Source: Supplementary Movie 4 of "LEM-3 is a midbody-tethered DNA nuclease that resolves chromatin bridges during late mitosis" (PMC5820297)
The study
The authors use early C. elegans embryos to ask what LEM-3, a DNA nuclease whose mutants were already known to be sensitive to ionizing radiation (IR), does during cell division. They combine mutants, RNAi, DNA damage and live imaging.

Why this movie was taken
It belongs to the part testing how LEM-3 relates to BRC-1 (the worm BRCA1, a homologous recombination factor) after DNA breaks. It films one embryo of the lem-3; brc-1 double mutant after IR; the dose and the exact time of treatment are not given for the movie. Single greyscale panel, spinning-disk confocal. The signal is most likely mCherry-histone H2B, which marks chromatin; this is inferred from the other live movies and not stated for this file. The related figure marks polar bodies in such embryos, but nothing is labelled in these frames. The methods give one image every 10 s at 23–24 °C in general; the file has 225 frames, with no printed clock or scale bar.

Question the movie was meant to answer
How do the chromosomes behave during early embryonic divisions when both LEM-3 and BRC-1 are missing and the DNA has been damaged?

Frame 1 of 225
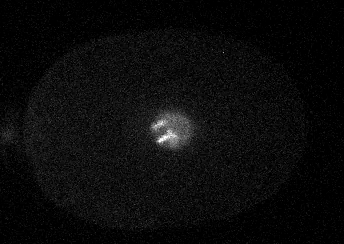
This is a C. elegans embryo, probably still a single cell (P0), since one central patch of chromatin is the only nuclear signal in the oval of cytoplasm. Normally the egg and sperm pronuclei meet, move to the centre and rotate with their centrosomes. Their envelopes then open, spindle microtubules capture holocentric chromosomes along their length, and sister chromatids separate cleanly before the cell cleaves.

Irradiation breaks DNA. BRC-1 supports homologous recombination, so without it some breaks or joined repair intermediates may persist into mitosis. LEM-3 is a nuclease that could cut DNA still linking sisters. With both missing, the test is whether chromatids can part, or stay tethered as bridges, lag or fragment.

The embryo now appears to be in late prophase or prometaphase. The presumed histone H2B marks two dense, roughly parallel bars of condensed chromatin, within and at the edge of a rounded haze that is probably unincorporated histone still confined to the nuclear space. That suggests the envelope is intact or only just opening. The bars may be the two parental chromosome sets, but they could also be groups of chromosomes from one optical section. No segregation has begun, so the frame cannot yet reveal linked DNA.

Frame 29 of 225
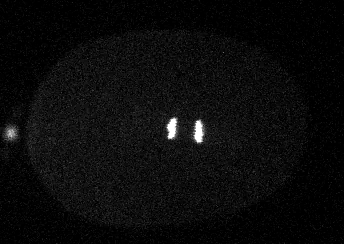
P0 has gone through congression and entered anaphase, and its sister chromatids are so far parting without a visible bridge. The haze of free histone faded over roughly the first 10 frames as the nuclear envelope became permeable, letting spindle microtubules reach the chromosomes. Scattered chromosome groups were then gathered into a single tight plate by frame 20. This plate held until at least frame 24, then split into two compact parallel bars, as expected when separase cuts cohesin and spindle forces pull the holocentric sisters apart. If frames are 10 s apart, envelope opening to anaphase took about 3 min, close to normal, so the damage caused no obvious mitotic delay.

The plate and then the separating sets shifted away from the extraembryonic spot, probably a polar body marking the anterior. That fits posterior spindle displacement by cortical dynein.

The gap between the sets looks empty, but thin DNA links could be too faint or out of focus. Later stretching is the stronger test.

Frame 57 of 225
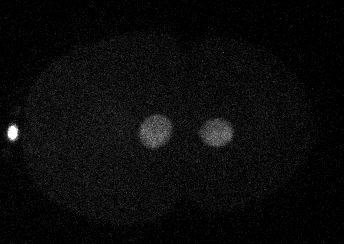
P0 completes anaphase, begins cleaving and forms two rounded daughter nuclei, with no DNA bridge or lagging chromatin visible. The chromatid sets move apart fast until about frame 38, then slowly. The posterior set swings from side to side, consistent with cortical dynein rocking the spindle. From frame 38 the cortex indents between the sets, slightly posterior of mid-embryo, and the deepening furrow marks out a larger anterior AB and a smaller P1.

From frame 43 the chromatin decondenses, probably as mitotic kinase activity falls and re-forming envelopes import proteins. H2B spreads evenly through swelling nuclei, larger in AB. Their transient two-lobed shape may reflect parental genomes decondensing side by side.

At frames 48–52 the nuclei taper toward each other. A fine tether could cause this, but so could uneven nuclear assembly, and it has largely rounded out. A spot briefly visible at the anterior cortex is probably the second polar body, not lost chromatin.

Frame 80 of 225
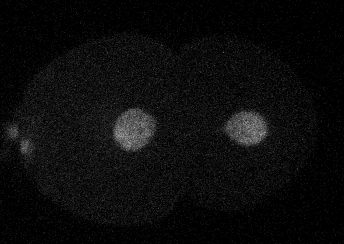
AB and P1 are in interphase, probably replicating their DNA, including any damage carried through the first division. Their nuclei keep importing histone and other proteins: H2B stays diffuse but brightens, and each nucleus widens by about a quarter, roughly doubling in volume if spherical. The nuclei also move steadily apart toward their cell centres, probably drawn by centrosomes and their microtubules. The brief shrinkage of the AB nucleus at frame 65 is a focus shift.

AB's nucleus becomes nearly round, but P1's keeps a blunt point toward AB, so my earlier reading that the tapering had largely rounded out was premature for P1. A thin DNA link held at the division site could cause this as the nuclei separate, which would fit loss of LEM-3, reported elsewhere to act at the midbody. However, no strand is visible, and a nucleus pulled by posterior centrosomes could also trail a point.

Two spots at the anterior now support the two-polar-body reading. Neither nucleus shows condensation yet.

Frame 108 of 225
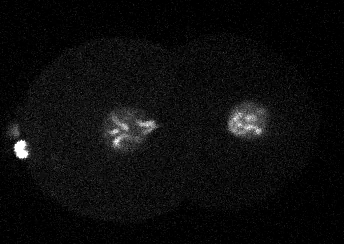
AB has entered prophase ahead of P1. Its H2B becomes granular by frame 89, then gathers into thick, separate threads by about frame 99, as condensin compacts replicated chromosomes. P1 shows clear texture only from about frame 99, roughly 100 s later if frames are 10 s apart. This resembles the normal AB-first order, linked elsewhere to more PLK-1 and CDC-25 in AB and checkpoint delay in P1, so damage has not obviously blocked mitotic entry. Free histone still surrounds AB's chromosomes, suggesting the nuclear envelope is not fully open.

The notable change is that AB's nucleus now tapers toward P1, with condensed chromatin reaching into the tip. P1 also pointed toward AB, but is rounder at frame 108. AB's earlier roundness therefore did not exclude a tether: chromatin held by unresolved DNA from the first division could be drawn taut as chromosomes compact. Centrosome forces could also deform the nucleus, and no continuous strand is clear.

The sudden polar-body brightening is probably a focus change.

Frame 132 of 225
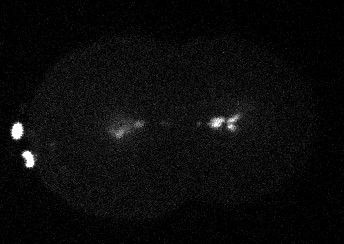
AB and P1 enter mitosis still apparently joined by DNA from the first division. In AB, free histone disperses between frames 112 and 116 as the envelope opens. Its chromosomes then gather by frame 128 into a lumpy plate along the AB–P1 axis, the usual orientation for AB's transverse spindle. One end, however, keeps pointing toward P1. P1 follows, losing its nuclear haze between frames 128 and 132, about 2–3 min after AB at 10 s per frame, so any added delay is small.

At frame 132, faint H2B spots lie between AB's tip and P1's chromatin, one on each side of the cell boundary and in line with both. This is the best evidence yet for a beaded tether, as unresolved links would leave without LEM-3 and BRC-1, though lagging fragments remain possible. The apparently clean first division probably concealed a bridge too thin or out of focus to see.

AB's chromatin suddenly dims, through either a focus shift or anaphase out of the imaging plane; separation is not visible.

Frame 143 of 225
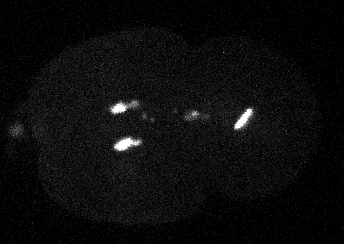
P1 is splitting its chromatin into chromosomes that can congress and a mass that cannot. Between frames 134 and 141 its posterior chromosomes gather into a tight oblique plate, the orientation expected for a spindle roughly along the AB–P1 axis. The anterior clump stays outside the plate, stretches into two spots and shifts to the AB boundary while the plate moves posteriorly. A tether from the first division probably holds it there against the spindle, although broken fragments without good microtubule attachment could also be left behind.

AB enters anaphase by frame 135, its two sets parting across the embryo with no bridge visible between them, but each has a lagging tail toward P1. Its earlier dimming was therefore mainly a focus shift. Faint H2B beads persist in a row between AB and P1's stray mass. The bead nearest AB is drawn out toward the tail of one set and almost meets it at frame 140, so this set probably carries the AB end of the link. Their persistence in a row strengthens the case for unresolved or broken links from the first division. Neither cell has halted: mitosis proceeds despite misplaced chromatin.

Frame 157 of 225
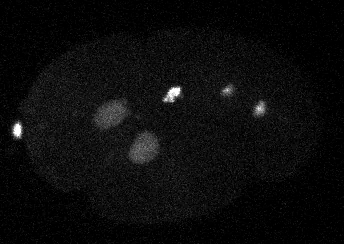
P1 divides the chromosomes it managed to align and leaves the stray mass behind. Its plate splits by frame 148, about 2 min after AB if frames are 10 s apart, and two compact sets move apart with no bridge visible between them. The stray chromatin never joins either set. It stays condensed near the AB boundary, so one P1 daughter, probably EMS, may inherit or trap it and genome content would be unequal. Its brightening and the anterior set's dimming are at least partly focus changes.

AB's sets decondense and round into two nuclei, absorbing most of their lagging tails, while the furrow at its anterior side deepens. The more anterior set stays close to the bead row: a beaded column runs from its tail at frame 145, and a short H2B process from its nucleus reaches the nearest bead at frame 155. That suggests the beads belong to a link still held by this nucleus. They become hard to see by frame 157 and may have left focus or been taken into the nucleus.

The normal rhomboid arrangement is emerging: one AB daughter shifts posteriorly, probably ABp, while P1's anterior set and the stray mass move toward the opposite, presumably ventral, side. Patterning therefore proceeds despite missegregation.

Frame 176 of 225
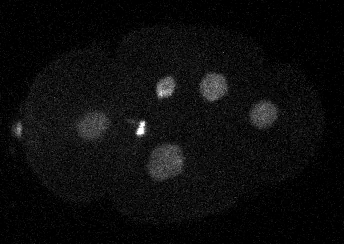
EMS now holds its share of the genome in two separate nuclei, because the stray P1 mass has formed its own. By frame 170 the sets inherited by EMS and P2 are decondensing, and by frame 176 they are round, evenly labelled nuclei. The stray mass changes later: it compacts, then swells and rounds beside the EMS nucleus but stays smaller and unevenly textured. It probably recruited an envelope of its own and imports proteins less well, as micronuclei elsewhere often do. The cell outlines place both nuclei in EMS, supporting my earlier guess.

Between ABa and ABp, a dense body comes sharply into focus by frame 161. It is most probably the second polar body: it is as bright, compact and two-lobed as the one last seen at AB's anterior cortex, and faint signal appears at the ingressing AB furrow and then along the new ABa–ABp boundary before it. AB daughters normally engulf this polar body about 5 min after the four-cell stage begins (PMC11581207), but no membrane is labelled here, so uptake is not seen.

Faint H2B beads and a bleb on ABa's nucleus reappear, so the beads lost at frame 157 were at least partly out of focus. Cleavage has nonetheless reached four cells.

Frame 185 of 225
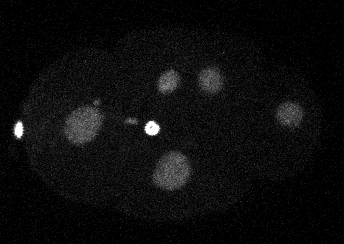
All four cells are in interphase, and EMS's extra nucleus is behaving more like a working nucleus: its bright patch disperses and it enlarges slightly into a smooth oval while EMS's main nucleus stays round. It remains smaller, but its H2B is at least as bright as its neighbour's, which weakens my suggestion of poor import. An envelope that can retain H2B probably surrounds it, though its repair and replication are untested. The two EMS nuclei draw slightly closer without merging.

P2's nucleus moves posteriorly and ABa's anteriorly, probably drawn by centrosomes. As ABa's nucleus recedes from the persistent bead, a very faint H2B thread spans the gap between them, clearest at frames 183–184. This is the first sign that ABa's chromatin is still tied to DNA outside its nucleus, probably the link left from the first division. A small H2B body also remains beside ABa's nucleus.

The dense body, probably the second polar body, changes from two lobes to a sphere with a dark centre. It may be turning or crossing the focal plane. It stays compact, as the chromosomes of an engulfed polar body do until its membrane breaks down (PMC11581207).

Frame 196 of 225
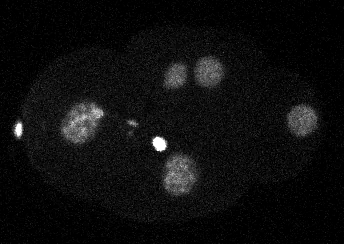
ABa and ABp have begun condensing their chromosomes for the next mitosis, so misplaced DNA from earlier divisions has not kept them in interphase. ABa's H2B becomes granular by frames 191–192 and gathers into bright threads by frame 196, when ABp is also clearly mottled. EMS and P2 nuclei stay smooth, matching the normal AB-lineage lead. The offset between ABa and ABp may partly reflect focus.

From about frame 189, ABa's nucleus forms a beak toward the persistent beads, with condensed chromatin in its tip, as AB did before its own mitosis. The faint H2B thread between nucleus and bead is still detectable until about frame 190, then only near the tip. A surviving tether pulled taut by compaction is therefore the likeliest explanation, though centrosome forces could also deform the nucleus.

EMS's main nucleus enlarges slightly. Its extra nucleus looks unchanged, but it is partly out of focus by frame 196, so the two cannot be compared fairly.

The dense body moves toward ABp's nucleus and loses its dark centre, becoming two-lobed, then oval. It may simply be turning, as a polar body carried between or inside the AB daughters could do.

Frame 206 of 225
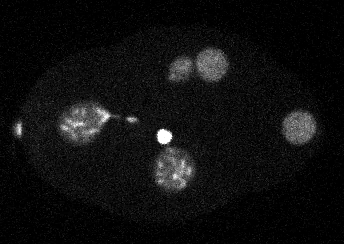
ABa's nucleus is physically connected to stray chromatin outside it. An H2B strand, once a barely visible thread, now runs from the beak almost to the persistent bead and is distinct by frames 204–206. A DNA tether therefore explains the beak better than centrosome forces alone. The bead barely moves while the tip draws out toward it and ABa's chromatin gathers into coarse threads, suggesting that condensation pulls against an anchor. With LEM-3 and BRC-1 absent, links from the first division were probably never cut or resolved.

The far end is uncertain. EMS's extra nucleus has an intermittent point facing the bead, with a brighter tip at frame 206, so it may hold the other end, but no strand spans that gap.

ABp also forms threads, and at frame 205 a piece of its condensed chromatin juts out to touch the dense body, which may be a link or only two neighbouring objects. Haze in both AB daughters suggests their envelopes remain closed. All three nuclei of EMS and P2 are still smooth and enlarging. EMS's extra nucleus grows too when in focus (frames 198 and 205), staying near two-thirds of its neighbour's area.

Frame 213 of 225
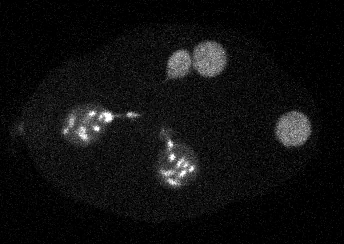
ABa and ABp are in late prophase, and compaction is revealing how DNA outside the nuclei is tied to them. Their H2B threads have shortened into separate rods, but the free-histone haze persists, so the envelopes have probably not opened. ABa's strand now visibly reaches the bead, which has a fine tip on its far side; its fading at frames 208 and 212 is probably focus.

EMS's extra nucleus has grown a thin tail aimed roughly at that tip. This strengthens the idea that one tether, left from the first division without LEM-3 and BRC-1, links ABa to the stray P1 chromatin, although a dark gap remains.

By frame 211, ABp also has a narrow neck with condensed chromatin inside, pointing to where the dense body sat. It could be a second tether or simply chromatin newly in focus. The dense body and polar body fade together, so the focal plane moved. The dense body's dark centre came and went within frames, suggesting focus rather than rearrangement. EMS's main nucleus and P2 remain in interphase.

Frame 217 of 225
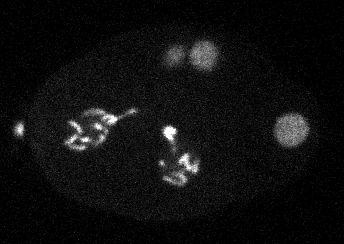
ABa and ABp have entered prometaphase with their unresolved chromatin still attached. Free histone haze thins from about frame 215 and is nearly gone by frame 217, so both envelopes have become permeable almost together and spindle microtubules can now reach the chromosomes. These are curved rods around the former nuclear space, with no plate yet.

ABa's strand survives this opening. It therefore is not just a nuclear-envelope protrusion, but contains chromatin continuous with, or tightly bound to, ABa's chromosomes. It tilts as they shift, while its far end stays nearly fixed, which again suggests an anchor.

ABp's neck now leads to the dense body, clearest at frame 216, though a faint gap remains at frame 217. The body is still most probably the second polar body, so the contact may be ABp chromosomes lying against it or overlapping it in depth. A real entanglement, or a stray-chromatin tether ending nearby, cannot be excluded.

EMS's extra nucleus dims with focus, so its tail cannot be tested. EMS's main nucleus and P2 remain in interphase.

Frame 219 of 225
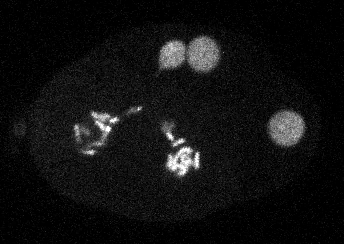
ABa and ABp remain in prometaphase: spindle microtubules are probably capturing their chromosomes, but neither has a plate. ABp's chromatin looks more tightly clustered, although a changing focal plane contributes. Its neck, continuous with the dense body at frame 218, resolves by frame 219 into two short rods lying in line between the body and the cluster. Their thickness resembles condensed chromosomes rather than a fine DNA thread. They could be ABp chromosomes held back by a tether, or chromosomes that lie beside the probable second polar body and have not yet congressed. The body's dimming alongside the anterior polar body is probably focus, not loss.

ABa's strand still projects from its chromosomes, but a faint gap opens near its base; stretching, breakage or defocus could explain this. As EMS's extra nucleus returns to focus, it again shows a fine tail aimed roughly at the strand's far end. That supports a shared tether, although the space between remains dark.

EMS's main nucleus and P2 stay smooth and in interphase.

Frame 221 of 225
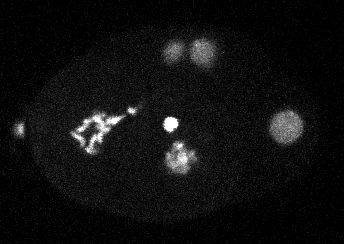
ABa and ABp are still in prometaphase, and ABa's chromosomes remain tied to the stray chromatin. Neither has formed a plate about a minute after envelope opening (if frames are 10 s apart), which is not yet a delay. The focal plane moves: EMS and P2 nuclei dim as the polar body brightens, so ABp's blur is not decondensation.

ABa's chromosomes draw into a more continuous, open outline that tapers into the strand, almost meeting its bead. The gap I noted at frame 219 was therefore probably mostly defocus rather than breakage. A faint tail beyond the bead still points roughly toward EMS's extra nucleus, as a tether under tension would, but no join is visible.

The dense body becomes a bright, compact sphere as the polar body returns, again fitting an internalised polar body. A rod touches it at frame 220, yet by frame 221 a dark gap separates it from ABp's chromatin. The link may lie in another plane, or the two may only have overlapped.

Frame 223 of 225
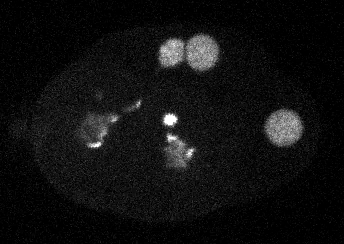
ABa stays in prometaphase with its chromatin tether intact: at frame 222 the H2B strand runs unbroken from its chromosomes through the bead into a tail beyond. The gap seen at frame 219 was therefore defocus, not breakage.

At frame 223 the focal plane shifts toward the EMS nuclei and the polar body disappears. ABa's chromosomes blur, yet the strand's far end stays sharp, so the tether probably slopes in depth toward EMS's extra nucleus. That could explain the dark gap between them. The extra nucleus again shows a very faint tail toward the strand, but no join is visible, so a shared link left uncut without LEM-3 and BRC-1 remains an inference.

ABp's chromosomes still reach toward the dense body, nearly touching it at frame 222, so attachment remains unresolved. Haze in both AB daughters is out-of-focus chromatin, and no plate can be judged. EMS's two nuclei look larger and closer mainly through focus; they remain separate, in interphase like P2.

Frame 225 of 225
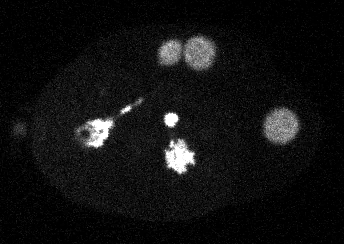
ABa and ABp are gathering their chromosomes toward metaphase, with ABa's tether still in place. As focus returns, the chromatin of both cells forms denser clusters than at frame 221, suggesting congression as spindle microtubules capture chromosomes. Neither has a clear plate, under 2 min after envelope opening at 10 s per frame.

ABa's chromosomes are concentrated on the side facing the tether, leaving a dark hole opposite. From there a thin neck leads through the bead into its tail, aimed at EMS's extra nucleus. Pull from the anchored DNA could bias congression, though one optical section may exaggerate this. The final gap to EMS remains unresolved.

At frame 224, ABp's rods bridge to the dense body; by frame 225 they seem drawn into the cluster, leaving only faint haze. This weakens a firm tether there, although focus could hide one.

EMS's two nuclei and P2 remain in interphase. The movie ends before AB-daughter anaphase: without LEM-3 and BRC-1, linked and misplaced DNA persists, yet the cell cycle continues.

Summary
Embryonic chromosomes condense, attach to spindles and part into daughter nuclei. Links between sister DNAs must be resolved before the cells separate. At 10 s per frame, P0 formed a plate by about 3 min (frame 20), was in anaphase by 5 min and began cleaving at 6 min, with no visible bridge. AB and P1 completed interphase, but as chromatin condensed, AB's nucleus tapered toward P1 (from about frame 88, 15 min, and strongly by frame 108). Faint H2B beads then lined up between the two cells (frames 131–132, 22 min). AB divided with tails lagging toward P1. P1 left a mass off its plate, and this formed a smaller second nucleus in EMS by 29 min (frame 176). A thread from ABa to a bead was barely visible in interphase (frames 181–188). Condensation later revealed it as a distinct H2B strand (frames 204–225), which survived envelope opening at 36 min and was still present at 37 min, as ABa and ABp congressed. EMS and P2 remained in interphase. The cells kept cycling and formed a four-cell arrangement despite misplaced DNA.

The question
The movie answers the question partly. In this irradiated double mutant, chromosomes condense, congress and largely segregate, but some chromatin stays linked, lags or is left behind. The clearest evidence is the stray P1 mass (frames 134–157), EMS's two nuclei (176–225) and ABa's strand (204–225, unbroken through its bead at 222). The beads between AB and P1 (131–151) suggest that a link from the first division persisted, but no continuous strand joins the two lineages. The bright body between ABa and ABp is most probably the second polar body, carried in along AB's furrow, and should not be counted as missegregated DNA. The movie cannot say whether each gene's loss, their combination or radiation is responsible. That needs unirradiated, wild-type and single-mutant embryos, in numbers. LEM-3's cutting activity is not seen.

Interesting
1. P0's anaphase looked clean, yet abnormalities appeared when chromatin next condensed. Irradiated lem-3 single mutants elsewhere also missegregate from the second division onward (PMC3285610). Fine DNA links may escape histone imaging until compaction stretches them. I am moderately confident. Full z-stacks with a DNA dye and a marker for ultrafine bridges, followed from P0 anaphase, would test this.

2. EMS's extra nucleus retains H2B as brightly as its neighbour, stays smooth and keeps enlarging, remaining near two-thirds of its area, or roughly half its volume if both are spherical. It probably has a working envelope and import, and is small because it has less DNA. I am confident of the second nucleus, but not of its function. An NLS reporter, lamin and nuclear-pore markers, DNA quantification and PCNA imaging would test import, envelope and replication.

3. Envelope opening in P1 followed AB by about 2.5 min, near the normal interval, despite the visible chromatin defects. The damage response may be silenced or tolerated here, since early worm embryos are reported not to arrest after DNA damage (PMC3285610). I am only moderately sure from one embryo. Measuring cycle times with and without IR, and after atl-1 or chk-1 RNAi, would test it.

